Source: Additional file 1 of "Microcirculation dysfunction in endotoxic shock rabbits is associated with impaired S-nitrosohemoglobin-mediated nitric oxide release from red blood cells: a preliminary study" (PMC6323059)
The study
The authors work with anaesthetised, ventilated Japanese big-ear rabbits, some given bacterial lipopolysaccharide (LPS) to produce endotoxic shock and some given DIDS, an inhibitor of the red blood cell membrane protein band3. They ask whether nitric oxide release from red blood cells is related to blood flow in the smallest vessels.

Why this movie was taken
It is the example of the ear recording used to monitor the microcirculation. Fur near the ear tip was removed, drops of pine tar were applied, and a microcirculation monitor (TR8000B) was fixed to the ear tip. It is a single-panel colour view, labelled × 200; no fluorescent marker is described. Recordings were close to 20 s long; the frame interval and scale bar are not given. For scoring, images were divided into four quadrants, and the predominant flow in each was graded absent (0), intermittent (1), sluggish (2) or normal (3). The treatment group and time point of this animal are not stated.

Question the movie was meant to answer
What is blood flow like in the small vessels of the ear, and how does it compare across the field and over time?

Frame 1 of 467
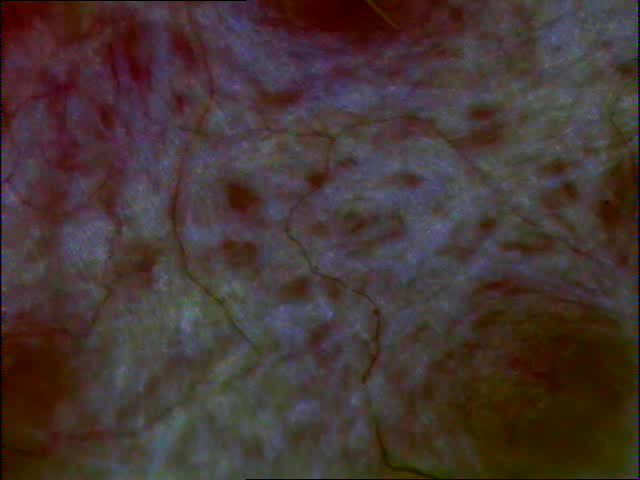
The ear skin is fed by arterioles that branch into capillaries barely wider than a red cell and drain into venules. With no label, haemoglobin supplies most of the vessel contrast, so each thin dark line marks red cells inside a vessel, while plasma and the wall are essentially invisible. Flow normally depends on arteriolar tone and on red cells deforming through the capillaries. Red cells may also adjust that tone: in other work, they release nitric oxide activity as they give up oxygen, with band3 proposed as part of the export route. The study tests this link using endotoxin, which disturbs microvascular flow, and DIDS, which blocks band3.

Here, several slender, winding microvessels cross the dermis, and one joins a transverse vessel at a branch point in the central field. They hold enough red cells to be traced over long stretches, so they are not empty. Their contrast fades in places, either because red cells are sparse there or because the vessel leaves the focal plane. The scattered dark patches and broad dark areas are probably deeper blood-filled vessels, follicles or pigment; a still cannot separate these. Nor can it show whether the red cells are moving, so flow cannot yet be graded and the treatment cannot be inferred.

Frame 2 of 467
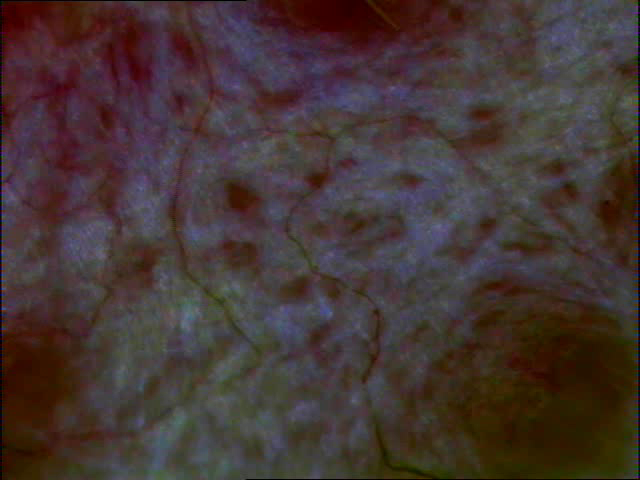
The microvessels keep their calibre, course and branch point over this single step, and no red cell or plasma gap can be followed from one position to another. The winding central vessel and its neighbour stay filled along the same stretches. The small differences in darkness along them are no larger than the general change in image tone, so they do not show red cells arriving or leaving.

This does not mean that flow has stopped. If the file covers about 20 s, one frame is roughly 40 ms, and in other capillary beds red cells can travel several cell lengths in that time. A closely packed column would still look unchanged, because one red cell simply replaces another. Flow will show only if gaps or denser clusters pass along a vessel over many frames. The dark patches also stay in place, which fits fixed tissue structures or deeper blood-filled vessels equally well.

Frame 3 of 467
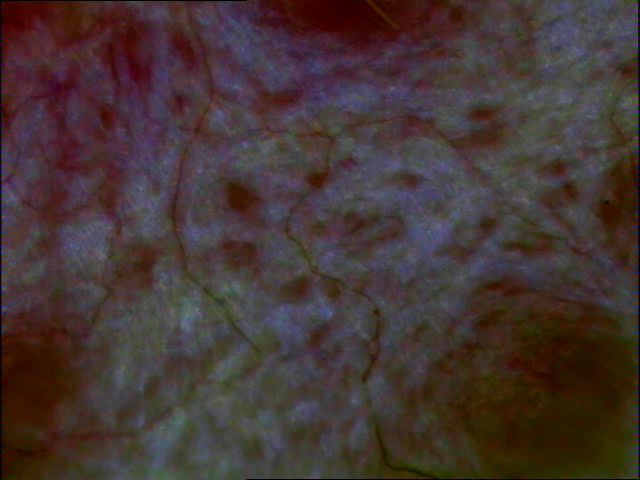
The microvessels did not visibly change over this step. The winding central vessel keeps its calibre and can be traced from the branch point, past the dark patch beside it, and on through its bends. It looks slightly crisper, but so do the neighbouring tissue fibres and patches, so this is a change in image sharpness and not red cells refilling the vessel.

No plasma gap or cluster of red cells can be followed along it or along the neighbouring long vessel. Across these first three frames, then, the red cell columns persist and neither vessel visibly narrows or empties. That is expected over so short a time even if arteriolar tone is changing, because smooth muscle usually takes seconds to alter calibre. Steady flow of closely packed cells and a stalled column both remain possible, so neither a flow grade nor an effect of endotoxin or band3 block can be read yet.

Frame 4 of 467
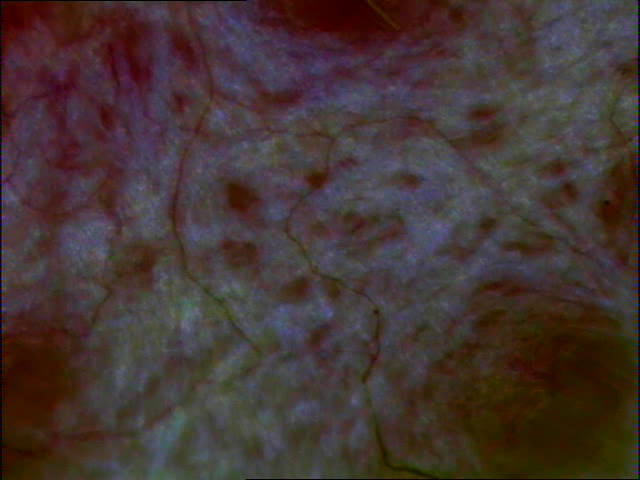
The microvessels again keep their calibre and their red cell columns over this step, with no plasma gap or cell cluster passing along them. Red cells are sparse, however, in the first part of the transverse vessel's far limb, just beyond the branch point. That stretch is clearly fainter than the near limb or the winding vessel even when the tone of the surrounding tissue is subtracted, so image tone does not explain it. It was already so in the earlier frames and does not deepen here, so it is a standing difference in red cell content and not cells draining away during this step.

The winding vessel has a small, dense spot at the sharp bend below the dark patches, and it stays at that bend in both frames. A cluster carried by brisk flow would probably have shifted, so the spot is more likely a fixed feature, such as a place where the vessel dips and more haemoglobin lies in the light path. A lodged red cell aggregate would also stay put, and slow movement could be too small to see in one step. The spot therefore does not show that flow has stopped, and flow still cannot be graded.

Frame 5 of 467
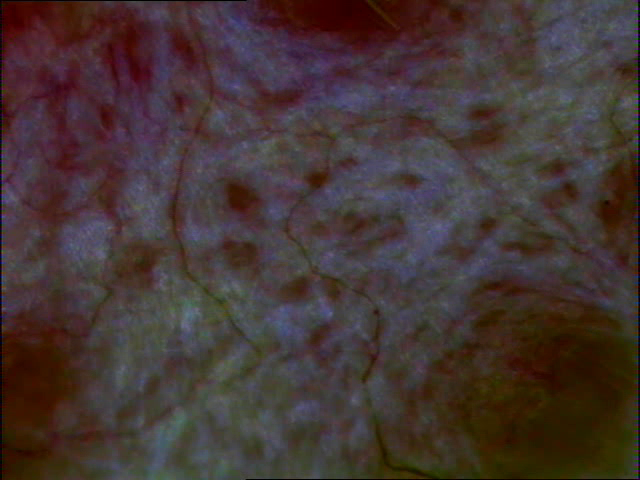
The microvessels did not visibly change over this step. The red cell columns in the winding vessel and its long neighbour keep their calibre and course, and no plasma gap or cell cluster can be followed along either. The sparse stretch just beyond the branch point, in the first part of the far limb, also stays where it was and is no fuller or emptier.

A stretch with few red cells should drift along a flowing vessel, so its fixed position could mean slow or halted flow. It could also mean that these opening frames repeat nearly the same moment, because their fine image texture barely changes either. For that reason the dense spot at the winding vessel's sharp bend gains little by holding its place once more: a dip in the vessel, a lodged aggregate and a moving cluster caught in a repeated image would all look alike. Closely packed cells could be passing unseen, so flow remains ungraded.

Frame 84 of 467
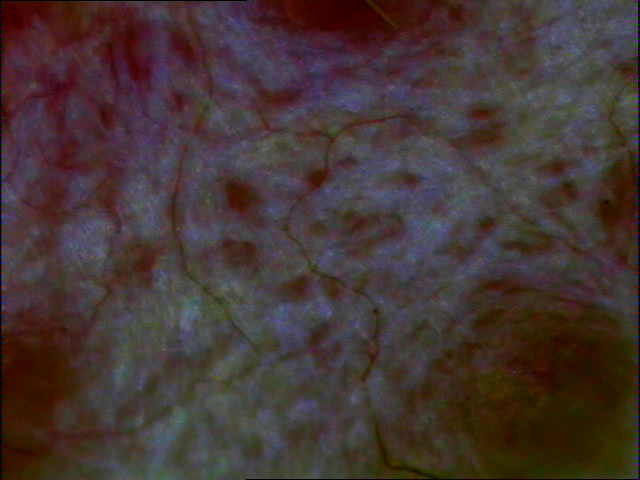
Blood is flowing through the central branch point, and it has been throughout this interval. The still opening ends at frame 7, when the sparse stretch beyond the branch point jumps down the far limb, so the first six frames were probably one held moment and not a stalled column. Plasma-rich gaps then reach the branch point from the transverse vessel's near limb at about frames 9, 20, 52 and 79. Most run into both the far limb and the winding vessel, so this is a diverging branch feeding two daughters.

Just before this frame, a dense train of red cells follows the last gap into the far limb. Its front advances about 25 pixels per frame, some six to seven times the width of the red cell column; fronts in the winding vessel are slower, at about four to five widths. Red cells probably travel in trains because they divide unevenly at upstream branches; in other tissues this phase separation is the main source of uneven red cell supply (PMC6750893).

Column width and course are unchanged, so the refilling reflects red cell traffic and needs no dilation. A gap also passes along a peripheral vessel beside the long one, near frame 72, so flow is not confined to the centre. The dense spot at the sharp bend has not moved. Treatment remains undetermined.

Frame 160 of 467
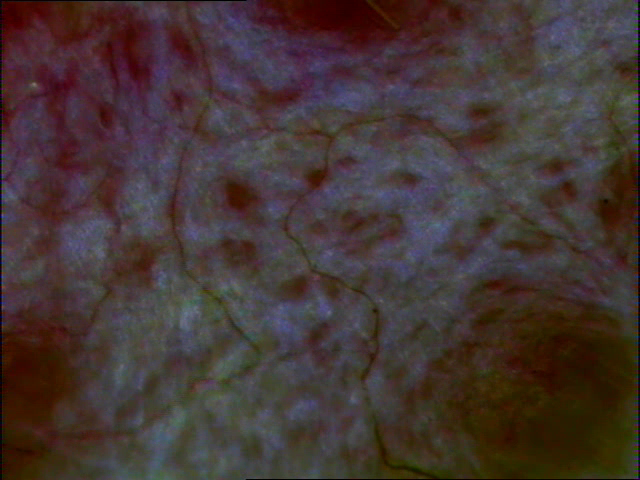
Red cells still travel through this network in trains, and several plasma-rich gaps have crossed it since frame 84. At the branch point they arrive at about frames 87, 93, 118, 122 and 136. The daughters do not receive them equally: the gap at 122 goes almost wholly into the winding vessel and barely marks the far limb, which is direct evidence of unequal red cell partitioning at this junction. By frame 160 both daughters hold nearly continuous columns again.

That gap empties the winding vessel stretch by stretch. Around frames 134 to 140 it passes the sharp bend and a dense train refills the vessel behind it, yet the dense spot stays in place while the column beside it disappears and returns. The spot is therefore not part of the moving column and does not block flow.

The gap then enters a faint side branch near the winding vessel's end, which runs to meet the long vessel's lower end. Gaps also sweep the long vessel near frames 90, 96 and 153, at about 50 pixels per frame, and the last one continues past its lower end into the same shared vessel. Both therefore drain into a common collecting vessel, probably a venule.

Calibre is unchanged. The long vessel's gaps mostly do not coincide with those at the branch point, so a shared fall in arteriolar inflow cannot explain them all.

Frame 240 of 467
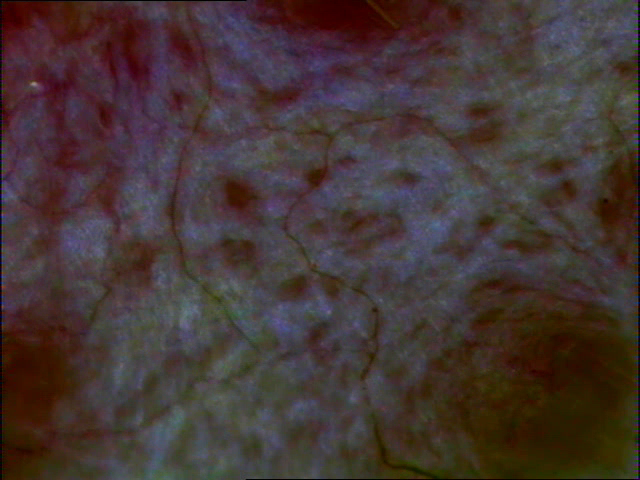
The network remains supplied with red cells, and this frame catches it between gaps. The far limb's column has its usual density along its whole length, as does the winding vessel through its bends. Only the lower end of the long neighbouring vessel is slightly pale, where a small plasma-rich gap is passing.

The main events came earlier in the interval. Gaps left the near limb at about frames 166 and 211, and each took roughly ten frames to run down the far limb, with a weaker gap entering the winding vessel at the same time. A large gap, with a dense train close behind it, swept down the long vessel near frames 199 to 203, at about ten or more column widths per frame. Another crossed the winding vessel's distal half at about the same time.

The branch point therefore received fewer gaps than in the interval before, so its red cell supply was steadier. Column width and vessel courses are unchanged, and the front speeds in the far limb and long vessel match those seen earlier. Nothing here suggests constriction, a lasting loss of inflow or a decline in flow. The dense spot remains fixed.

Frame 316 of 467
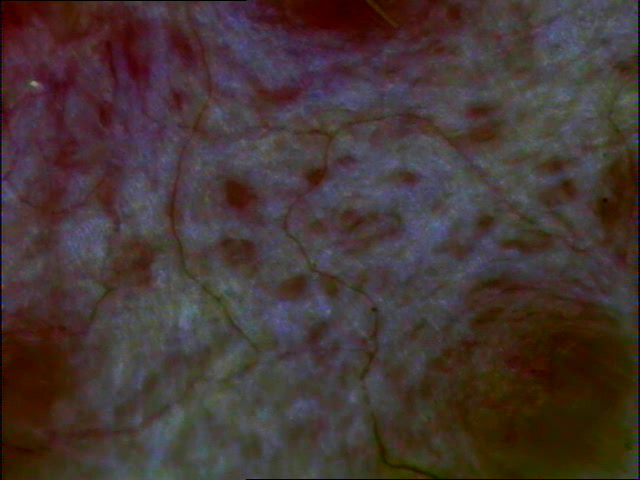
Red cells continue to pass as trains, and the far limb is full from the branch point round the bend, as it was at frame 240, except at its distal end. There a plasma-rich gap is just leaving: it entered the limb near frame 307 and can be followed down the descending course over the last few frames. The lower end of the long neighbouring vessel is darker than at frame 240, because the small gap there has passed.

During this interval gaps reached the branch point at about frames 258, 281 and 306. The first entered both daughters, whereas the second entered the far limb and left almost no trace in the winding vessel. A few frames before it, a different gap ran down the winding vessel, reached its end by about frame 290 and passed into the side branch. Neighbouring gaps thus took different daughters, which again points to unequal red cell partitioning at the branch point.

Courses and column width are unchanged, and the far-limb gaps move at about the earlier speed. Brief swings in arteriolar inflow may add to the pattern, but they would not by themselves send successive gaps into different branches. The dense spot remains at its bend, and treatment cannot be inferred.

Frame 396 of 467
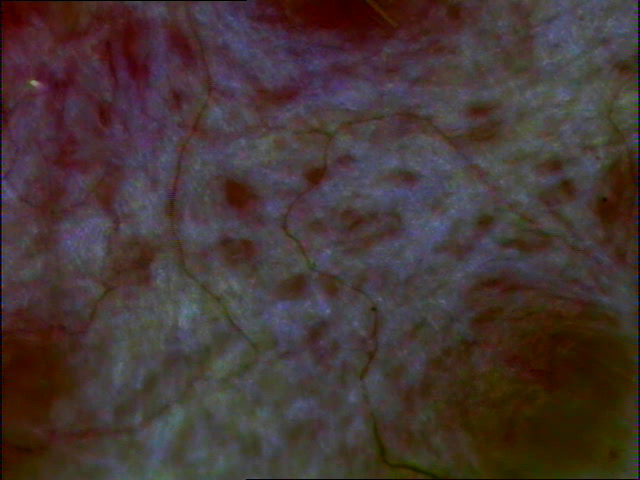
Red cells are thin in the far limb's last descending stretch because a plasma-rich gap is passing there: it left the branch point near frame 389 and has travelled most of the limb. The near limb and the upper winding vessel are also sparse, as another gap reaches the branch point. The rest of the winding vessel holds its usual column.

The long neighbouring vessel carries a clear gap of its own. It was in the upper part at frame 394 and is now past the middle, ahead of its lower end, which is still filled. That is an advance of several tens of pixels per frame, roughly ten column widths, so flow here is brisk.

This was a busy interval for the long vessel: a close pair of gaps swept it near frames 319 and 325, and several smaller ones followed between about 344 and 381. The branch point received gaps at about frames 349, 378 and 387. These timings mostly differ, so the two routes are supplied with red cells largely independently.

Courses and column width are unchanged. The pale stretches are moving, so they show uneven red cell traffic and not intermittent flow. Gap spacing is irregular, which gives no sign of a regular vasomotor rhythm. The dense spot has not moved, and treatment remains undetermined.

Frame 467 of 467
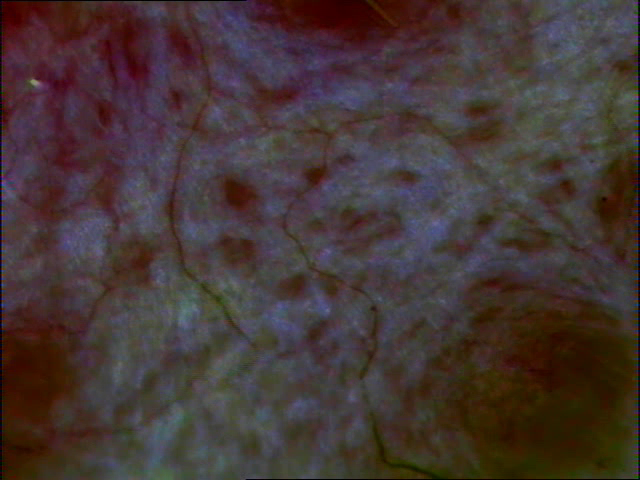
Red cells are still moving briskly through the long neighbouring vessel as the recording ends. Two plasma-rich gaps pass down it in quick succession, near frames 458 and 462, separated by a short train. A dense train follows the second gap round the bend, advancing about ten column widths per frame, and by the last frame it has refilled nearly all of the vessel's lower half. The direction matches every earlier sweep, so the pale stretches were passing gaps and not blockages.

At the branch point, a gap arrived at about frame 396 and another at about 450, with a long, quieter stretch between them. The second crossed the far limb within about ten frames. Fronts in the far limb now move at about 30 pixels per frame, slightly faster than early in the recording, so flow there has not declined. The far limb is mildly sparse near its bend and the upper winding vessel is thin, although the winding vessel's lower bends stay filled.

Vessel courses are unchanged with no clear narrowing, so uneven red cell partitioning still explains this best, although inflow could also vary. The fixed spot has not stopped flow. The central vessels are perfused, with red cell supply fluctuating between branches. Treatment remains undetermined.

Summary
The ear's dermal microvessels carry red cells in trains separated by plasma-rich gaps, and the central branch point shares those cells unequally. Haemoglobin provides the contrast, so a vessel that fades has probably lost red cells, without necessarily narrowing or losing plasma flow. The first six frames probably repeat one moment, so their stillness says nothing about flow. From frame 7 onward, some 18 gaps reach the branch point from the transverse vessel's near limb, irregularly and about one a second if the file spans 20 s. They then run down the far limb and the winding vessel. Larger gaps sweep the long neighbouring vessel near frames 90, 96, 153, 199, 319, 325, 373, 396, 458 and 462. The far limb did not swing between full and empty states: it was well filled at frames 160, 240 and most of 316, and its thin distal stretch at 396 was a gap in transit. The winding vessel and the long vessel drain into a common collecting vessel. Columns kept their width to within about half a pixel, so red cell partitioning explains the gaps better than constriction.

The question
The movie answers in part. Flow is present and brisk from frame 7 to the end, always in the same direction in each vessel followed. Fronts advance about 25 pixels per frame in the far limb (six to seven column widths), 16 to 20 in the winding vessel and 40 to 55 in the long vessel. The far limb ends slightly faster, at about 30, and the long vessel perhaps slightly slower, so there is no general decline. Each quadrant contains at least one vessel with moving red cells, which excludes absent flow in those vessels. I would not call the flow intermittent, because the pale stretches travel and the columns are not seen to stop. A formal score needs the predominant flow in each quadrant, and many peripheral vessels are too faint for that. Without group, time point or comparison animal, the movie cannot test endotoxin, band3 or nitric oxide effects.

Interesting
First, the branch point sends successive gaps into different daughters. The gap at frame 122 goes almost only into the winding vessel, and the one at 281 almost only into the far limb. Red cells are probably being partitioned unequally, which would change local oxygen supply; in other work this phase separation is the main source of uneven red cell distribution (PMC6750893). I am fairly confident; a plasma tracer would show whether plasma flow stays steady.

Second, the faint vessel at the long vessel's lower end is a real connection. Gaps from the winding vessel enter a side branch, reach that point near frame 143 and continue onward, and gaps from the long vessel turn into the same path. It is probably a collecting venule; wall labelling or a wider view would test this.

Third, the dense spot at the sharp bend stays in place while the column beside it empties and refills around frames 134 to 140. It is not part of the moving column and does not block flow; pigment or an adherent cell is more likely than a dip filled with flowing red cells. By contrast, the dark line continuing below the winding vessel never shows a passing gap, although it is as dark as the vessel above. It could be a steadily packed or slow vessel, or no vessel at all. Refocusing, plus leukocyte and platelet labels, would help separate these.

